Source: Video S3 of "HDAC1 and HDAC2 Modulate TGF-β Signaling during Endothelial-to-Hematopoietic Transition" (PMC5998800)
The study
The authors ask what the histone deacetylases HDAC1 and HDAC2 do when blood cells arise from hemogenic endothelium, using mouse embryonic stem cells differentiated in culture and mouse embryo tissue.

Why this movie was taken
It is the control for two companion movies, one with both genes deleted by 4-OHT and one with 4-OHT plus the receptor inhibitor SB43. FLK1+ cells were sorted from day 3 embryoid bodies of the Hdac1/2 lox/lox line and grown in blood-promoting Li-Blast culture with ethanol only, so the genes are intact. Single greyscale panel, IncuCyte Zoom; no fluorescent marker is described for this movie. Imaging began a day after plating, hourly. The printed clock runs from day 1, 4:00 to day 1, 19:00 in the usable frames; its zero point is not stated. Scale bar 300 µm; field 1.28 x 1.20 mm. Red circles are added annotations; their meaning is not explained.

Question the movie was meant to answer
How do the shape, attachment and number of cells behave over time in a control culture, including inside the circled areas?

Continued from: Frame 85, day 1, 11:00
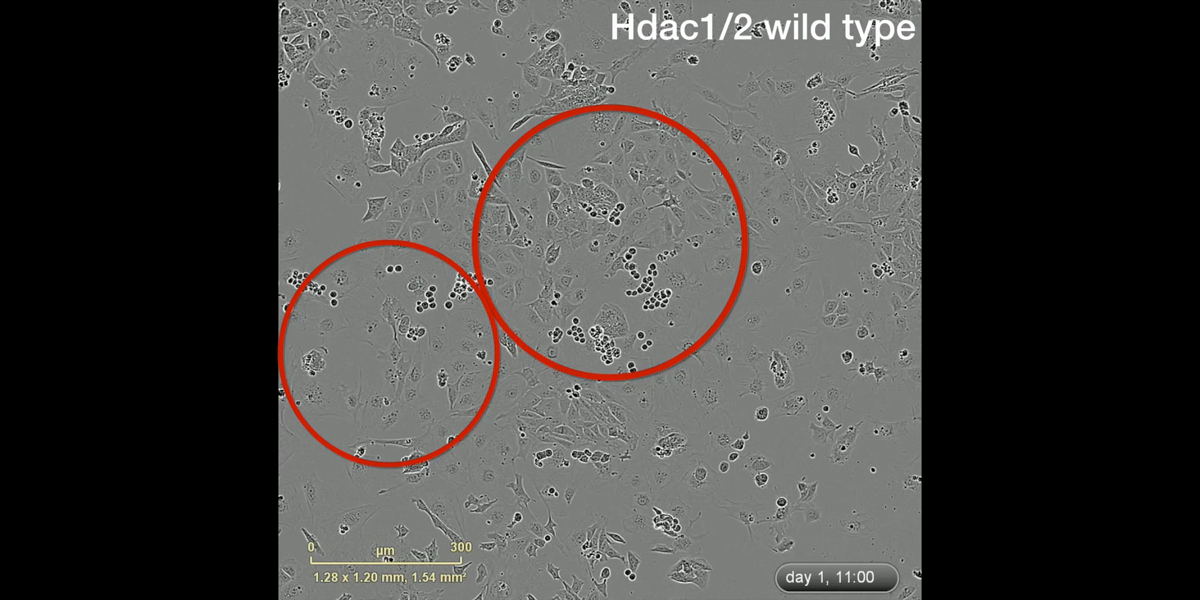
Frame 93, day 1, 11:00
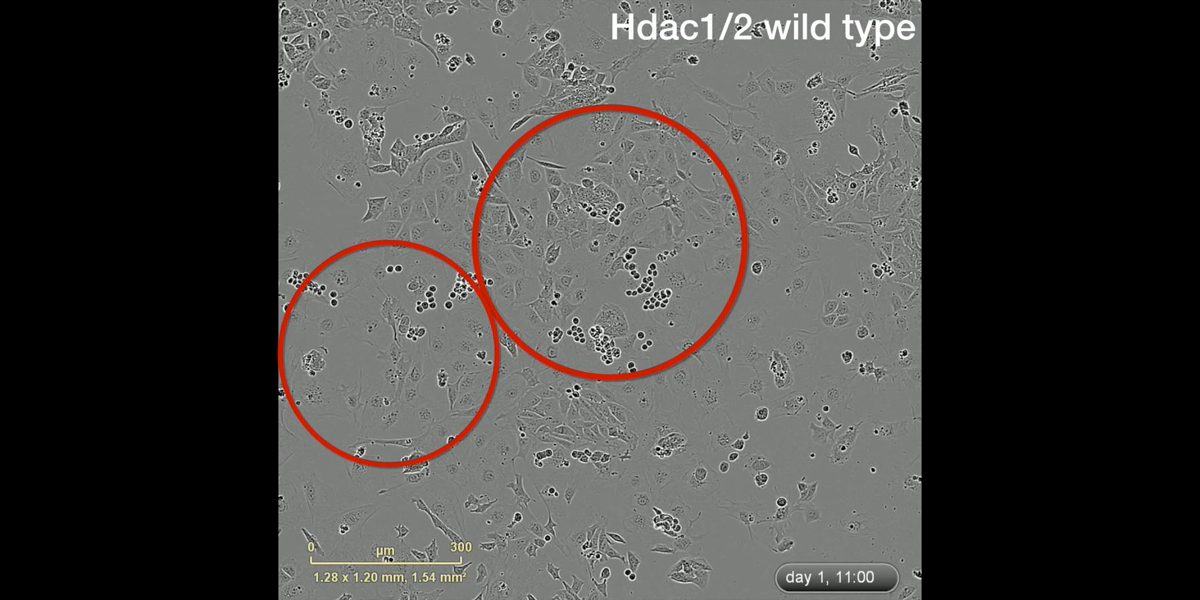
The culture has not advanced: the clock still reads day 1, 11:00 and every cell keeps its place, so this is the same hourly image held on screen. It cannot show whether the round cells at the upper colony's lower margin are leaving it or only resting there.

The held image does show how unevenly the round cells are distributed. In the smaller circle they gather in its upper half, while most cells in the lower half remain thin and well spread, with few round cells among them. Local production by a few founders, followed by division, could give this pattern, but so could wandering cells that stick together. A touching pair of similar-sized round cells near the circle's top fits a recent division, though chance contact would look the same. If the upper colony is a true source, its attached area should shrink as round cells accumulate; if the cells merely slid off, it should persist.

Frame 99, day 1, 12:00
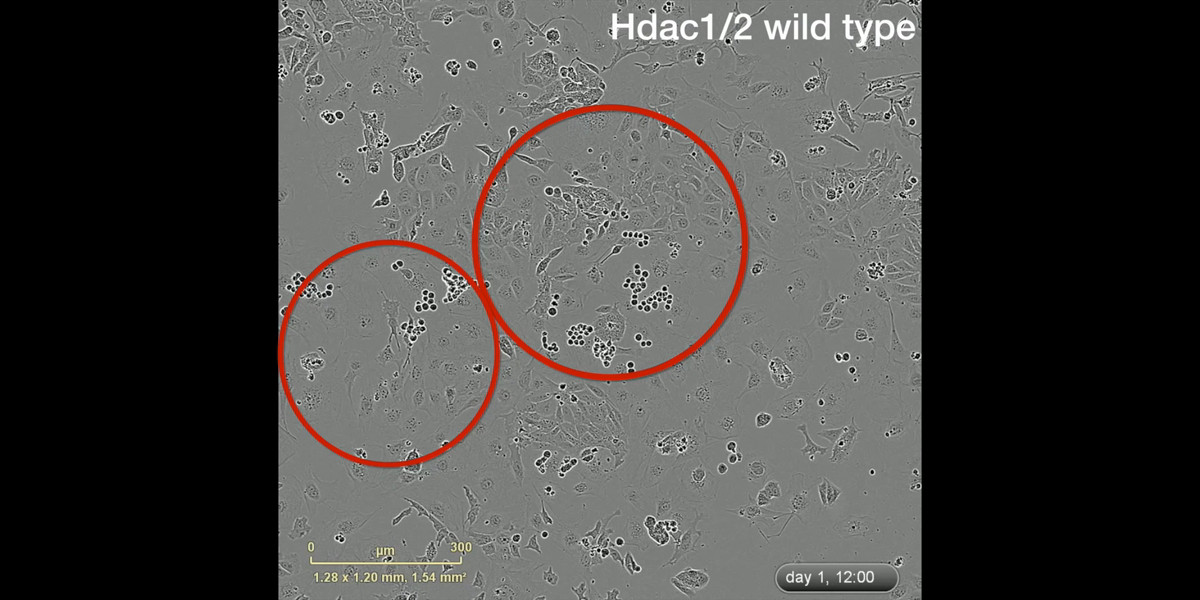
The round cells are becoming more numerous as they regroup, while the adherent colonies stay attached. The larger circle now holds about 76 separable round cells, up from about 65 an hour ago, although unstacking could add a few. The upper colony has flattened into a broader, angular sheet and fewer round cells line its lower margin, while a row of about seven now lies just below it. Cells sliding off the margin could have formed that row, as could the top of the right-hand group, which has shifted. If the margin cells had come from the colony's own attached cells, its footprint should have shrunk, so its case as their source is weaker.

Flat cells divide too: above the upper colony, a spread cell shows a sharp dark bar across its middle, the metaphase plate of aligned chromosomes. It has stayed broad through mitosis, so a dividing flat cell need not look like a round blood cell. To the right of the larger circle, a round cell has been replaced by a close pair, probably by division. The left-hand group has gathered into a rosette beside a short chain, partly at the expense of its neighbour. Division remains better supported than flat-to-round conversion.

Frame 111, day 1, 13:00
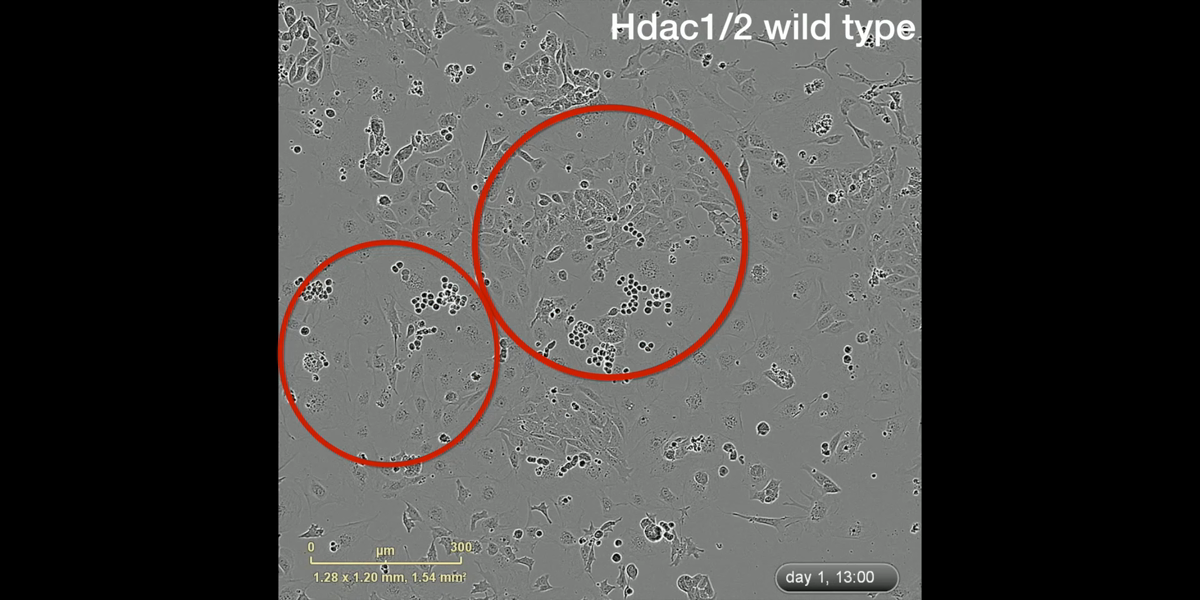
The round cells are still sorting themselves by weak, renewable adhesion, and their apparent rise in number is mostly unstacking. In the smaller circle, the packed bunch near the larger circle has opened into a single layer and joined the neighbouring cluster, exposing about 25 separate cells. In the larger circle, the count is flat at about 76. Over the same hour, the group at the smaller circle's upper outer edge has tightened into a rosette. Neighbouring groups behaving oppositely argues for local crawling and cell-cell contact over fluid drift.

In the larger circle, the upper colony has drawn up again into a bordered dome, without a burst of round cells around it. Its contraction therefore looks like recurring actomyosin tension, not commitment to release. The row below it persists apart from the right-hand group, weakening my suggestion that it was that group's top. The left-hand rosette is slightly fuller. The chain beside it has not clearly joined it: an elongated cell with small round ones now lies near its former place, toward the circle's edge. Flat-to-round conversion remains unshown.

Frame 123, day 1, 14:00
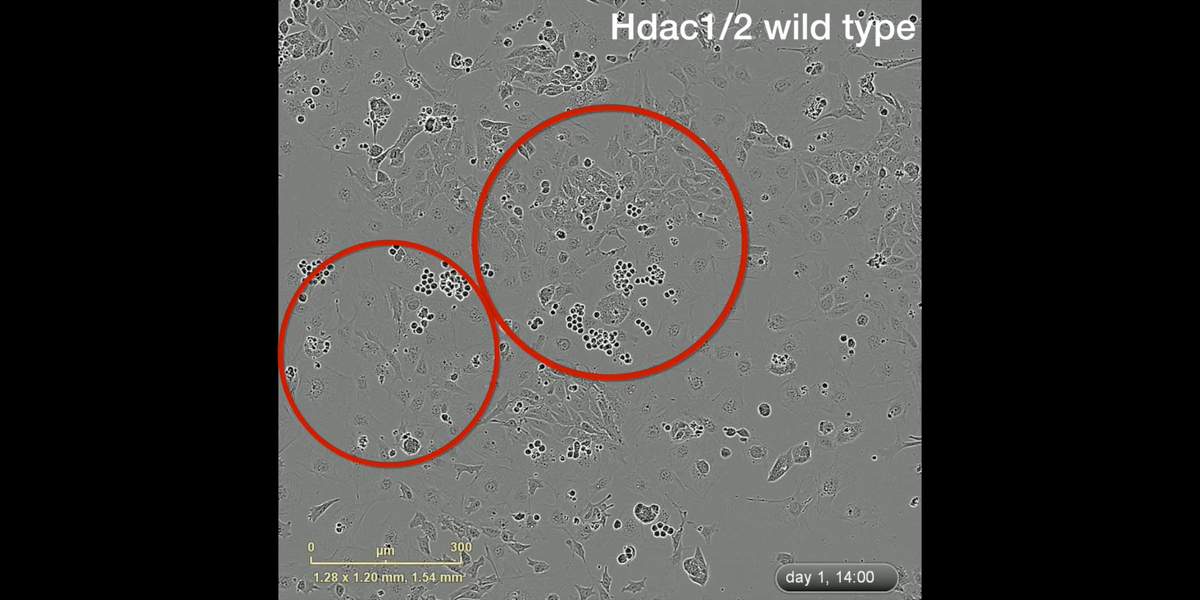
The clearest sign of round-cell production this hour is a probable division at the lower right of the larger circle. A trio that had held one large and two small round cells since 11:00 has become a row of four equal cells, each about the size of the former small ones. The large cell had probably grown and entered mitosis, then split in two, while its small neighbours did not divide.

Flat cells and round groups share a shift of about 35 µm, which points to a field offset rather than migration. Allowing for it, round cells mostly re-sort locally. In the smaller circle, the single layer has repacked into a dense rosette and a looser cluster, as weak mutual adhesion would allow. The row below the upper colony has folded into a tight group of about six, still separate from the others.

The upper colony has relaxed into angular, attached cells, again without mass release, while the spiky colony beside the left-hand group has contracted. It shows no fresh shedding: two round cells have lain against it since 10:00, and the lobed clump below lies where the elongated cell was an hour ago.

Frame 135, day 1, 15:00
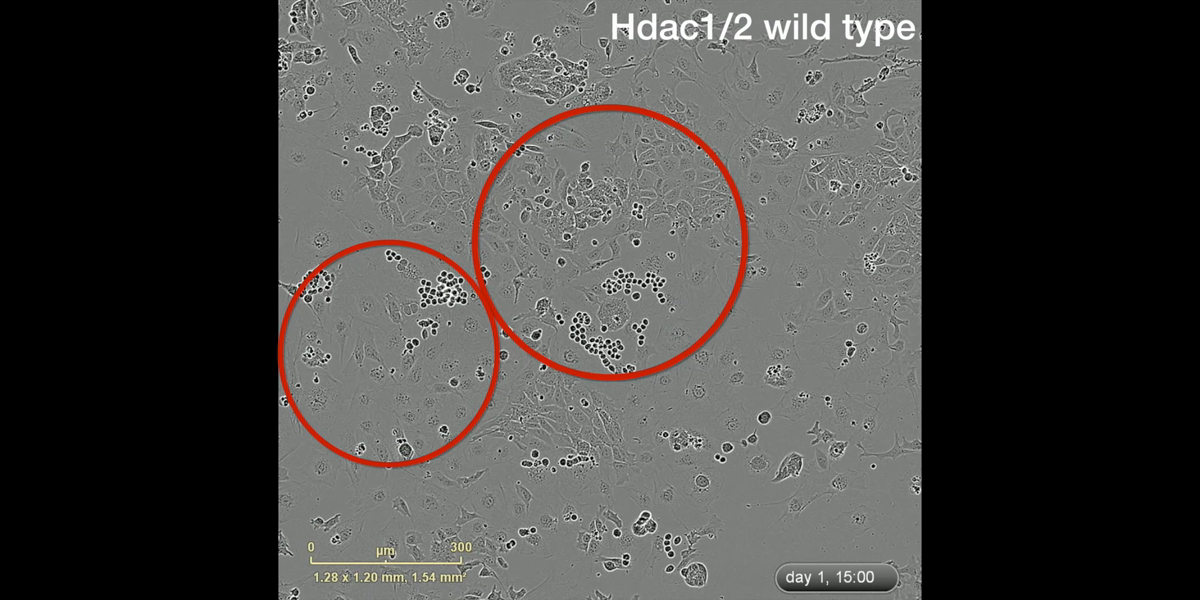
The round cells are cohering into larger groups, which fits weak mutual adhesion. The larger circle now shows about 90 separable cells, up from about 80, but the whole field holds about 210 both times, so unstacking or movement across the circle's border may account for the gain. In the smaller circle, the rosette and looser cluster have fused into one group. In the larger circle, the two right-hand clusters have opened into a continuous band, and the left-hand pair has joined into a curve. The granular colony between them barely moves, so this is real cell rearrangement and not mainly a field offset.

The row of four at the lower right has bent into a Y and now touches a pair, making six. The pair may have arrived from nearby, since six cells cannot come from one complete round of division of four. The upper colony's angular cells now look plumper, and smooth oval cells lie along its left edge. Some may be partly rounding, but its earlier tension cycles gave similar changes, and none is seen detaching.

The spiky colony keeps its two adjacent round cells. The lobed clump below it is now one large round cell with a small bud, so the lobes may have been blebs of a single cell.

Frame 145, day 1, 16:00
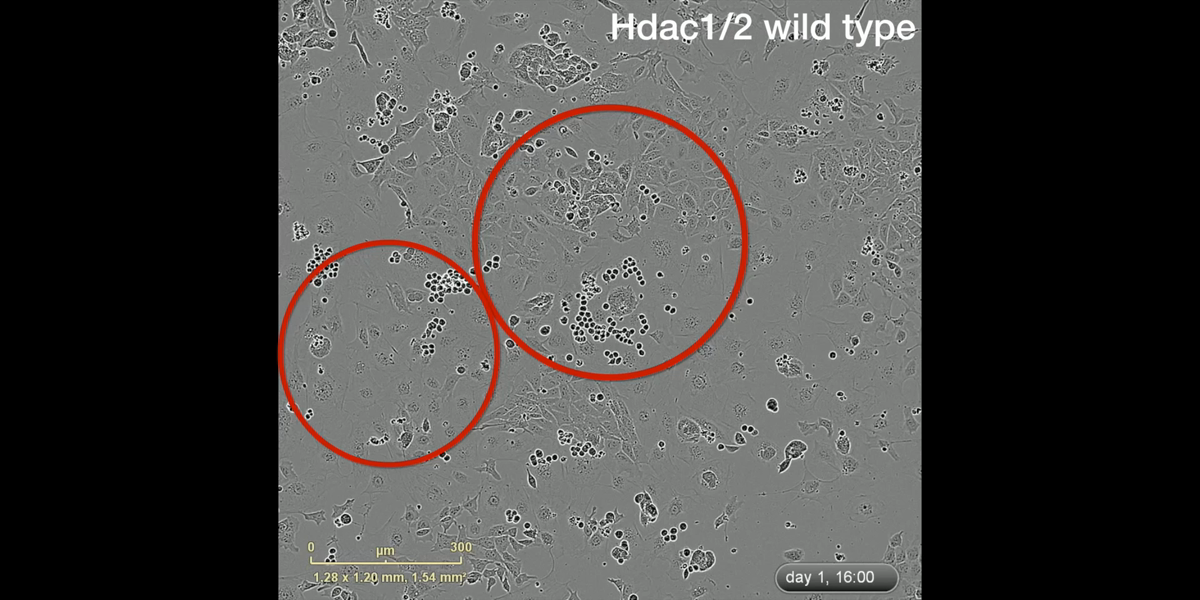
The round cells are rearranging around the adherent colonies, with no secure gain in number this hour: the larger circle holds about 90 both times. In that circle, the left-hand curve has reached up around the granular colony and the right-hand band has broken into a smaller cluster and strays, so round cells now ring much of that colony. Flat cells and colonies share an offset of roughly 30 µm, but this regrouping is relative to the colony, so it is real. Crawling and brief adhesion would explain it without release from within.

The row of four at the lower right keeps its own place outside the ring, and the pair that touched it has moved away. The four therefore behave as one coherent unit, as sister cells would, while the pair was probably a passer-by.

The spiky colony has spread into a flat patch, showing that its contraction was reversible. A grainy, refractile heap now caps the left-hand group as the band's left half disappears, so it is probably round cells piled on one another, though some could be dying. The upper colony has drawn into fewer, plumper angular cells with a few round ones at its lower margin, consistent with local rounding or another tension cycle.

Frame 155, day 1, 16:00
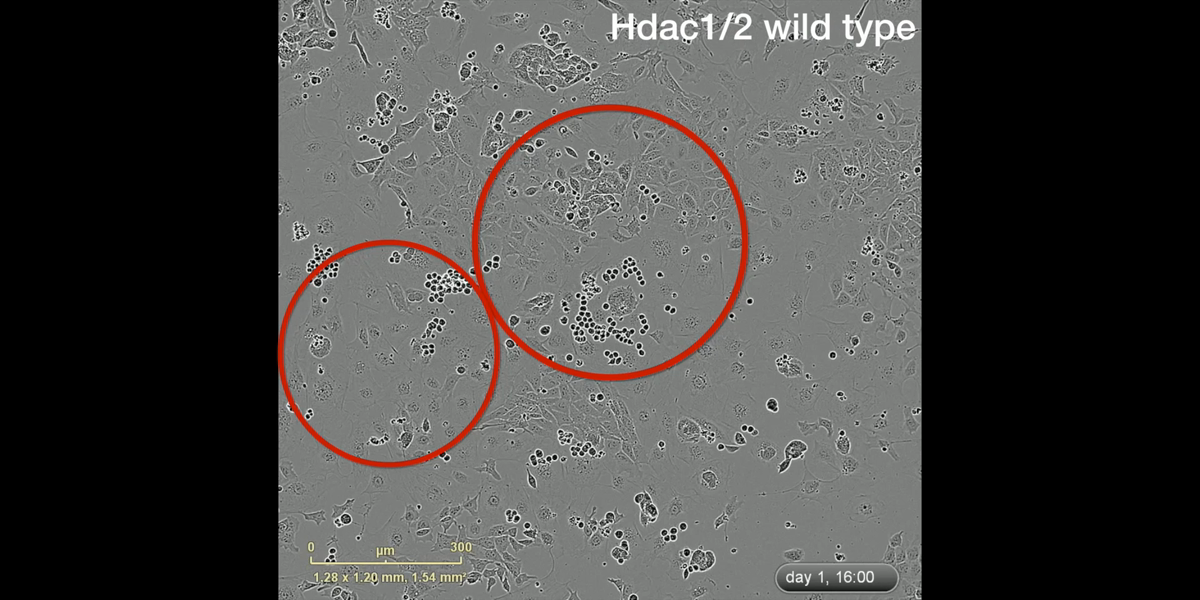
The culture has not advanced: the clock still reads day 1, 16:00 and every cell keeps its place, so this is the same hourly image held on screen. It cannot show whether the ring of round cells in the larger circle is still forming or already breaking up.

The held image does refine what holds that ring together. Most of its cells touch one another in chains and small sheets but stand off from the granular colony, with only an occasional round cell near its edge. Adhesion to the colony's margin is therefore an unlikely cause. Contact between round cells, or with thin flat cells surrounding the colony, fits better, and the gap also gives no support for fresh release from it. The ring cells are mostly smooth and even in size. The grainy heap beside them has the overlapping outlines seen in other densely piled groups here, so shape alone cannot separate stacking from death.

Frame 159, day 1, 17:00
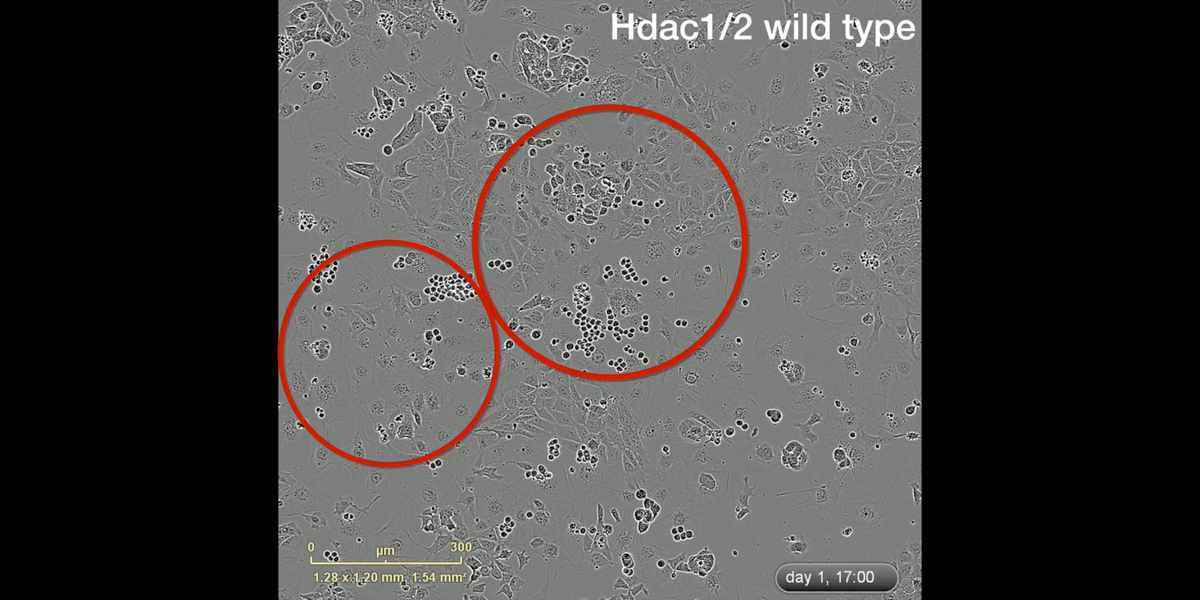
The upper colony in the larger circle now gives the clearest picture so far of cells partly rounding in place. Many of its angular, tightly fitted members have become plump, smooth-edged ovals, most obviously along the left and lower margins, though they still touch the colony. Loosening of dish adhesions and raised cortical tension could do this, as early in endothelial-to-hematopoietic transition. However, the colony has contracted and relaxed before, and these cells are larger than the free round cells, so commitment to a blood fate is unproven.

The round cells again re-sort without secure gain. The ring's upper arc has broken into two small clusters, the lower groups have loosened, and the bunch in the smaller circle has opened into a flatter layer. The granular colony inside the ring has flattened, with no burst of round cells.

The grainy heap beside the left-hand group has drawn into a tighter pile. Overlap of round cells in several layers would give its uneven outlines. A companion control culture with a caspase 3/7 reporter does show some signal inside such groups, so local death is possible but not shown here.

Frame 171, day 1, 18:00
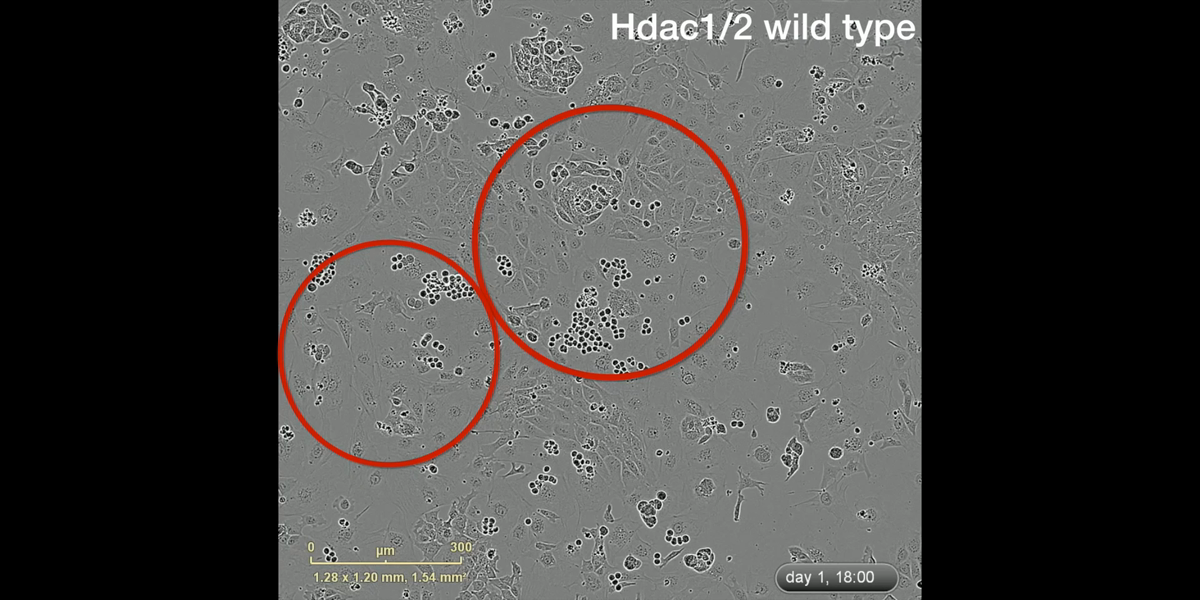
The round cells are multiplying by division in at least one place, and part of the upper colony's rounding has persisted while the rest has reversed. Near the left edge of the larger circle, an isolated row of four round cells has become a compact cluster of about eight, in the same place relative to the flat cells around it. Their dark bodies have shrunk from about 11 to about 8 µm across, roughly halving each cell's volume. This is what one near-synchronous division of all four would produce, with little growth since, and it argues against arrival. They are probably a small proliferating blood clone.

Most of the upper colony has spread back into a granular disc rimmed by flat, elongated cells, as in its earlier tension cycles. Along its upper-left edge, however, a tight group of about four rounder, more refractile cells now sits close to where plump ovals lined the left margin an hour ago. They are probably the same cells rounding further, which would fit an early step of release, although mitotic rounding or arrival could look similar.

Elsewhere in that circle, the two upper clusters have fused and the lower groups have packed together, so weak mutual adhesion still drives most regrouping.

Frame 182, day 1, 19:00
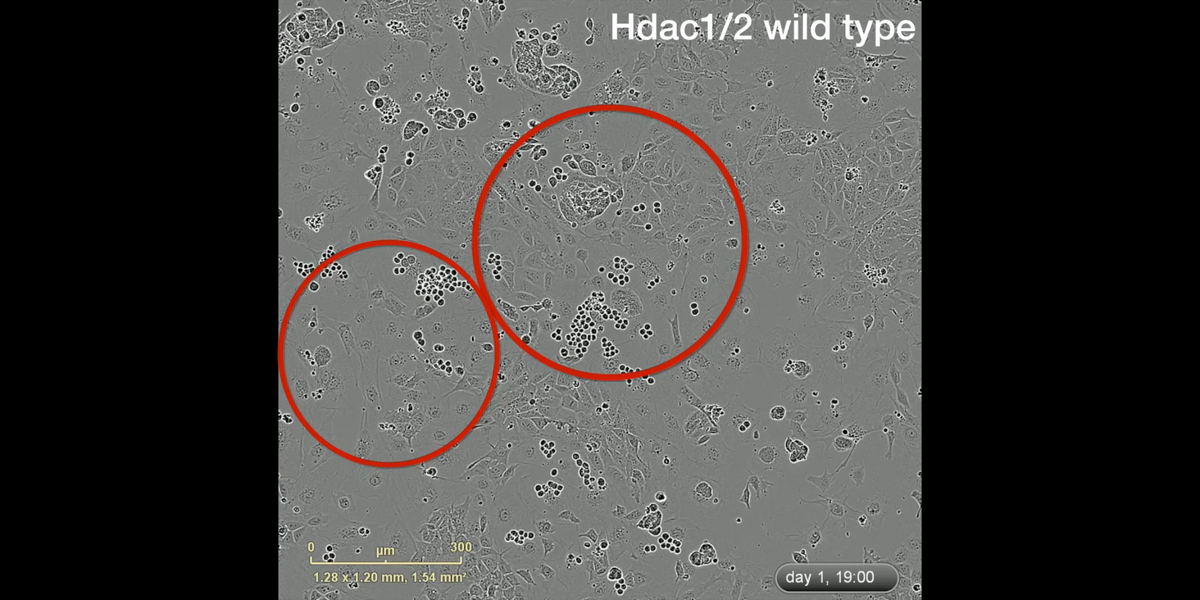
The round cells persist as a loosely cohesive population, and cells at the upper colony's left edge now look rounder and freer. The tight group there has become three small, refractile round cells and one oval, barely touching the colony. They are the best candidates here for attached cells turning round, but an hourly, unmarked record cannot follow each one. Just beside them, a single large round cell has been replaced by two smaller ones, most simply a division.

The colony itself has drawn up into a bordered dome, and elongated cells along its upper rim are now plump ovals. This continues its tension cycles without mass release. Between the two circles' upper edges, a spindly cell with a rounded body is gone and two touching round cells lie nearby; mitosis, early rounding or arrival could explain this.

The cluster near the larger circle's left edge holds seven or eight cells, merely more strung out, so its doubling at 18:00 was lasting, with no second round yet. At the smaller circle's outer edge, one packed group has opened into two, again fitting weak adhesion. Local proliferation is better supported than flat-to-round conversion, which remains possible at the colony margin.

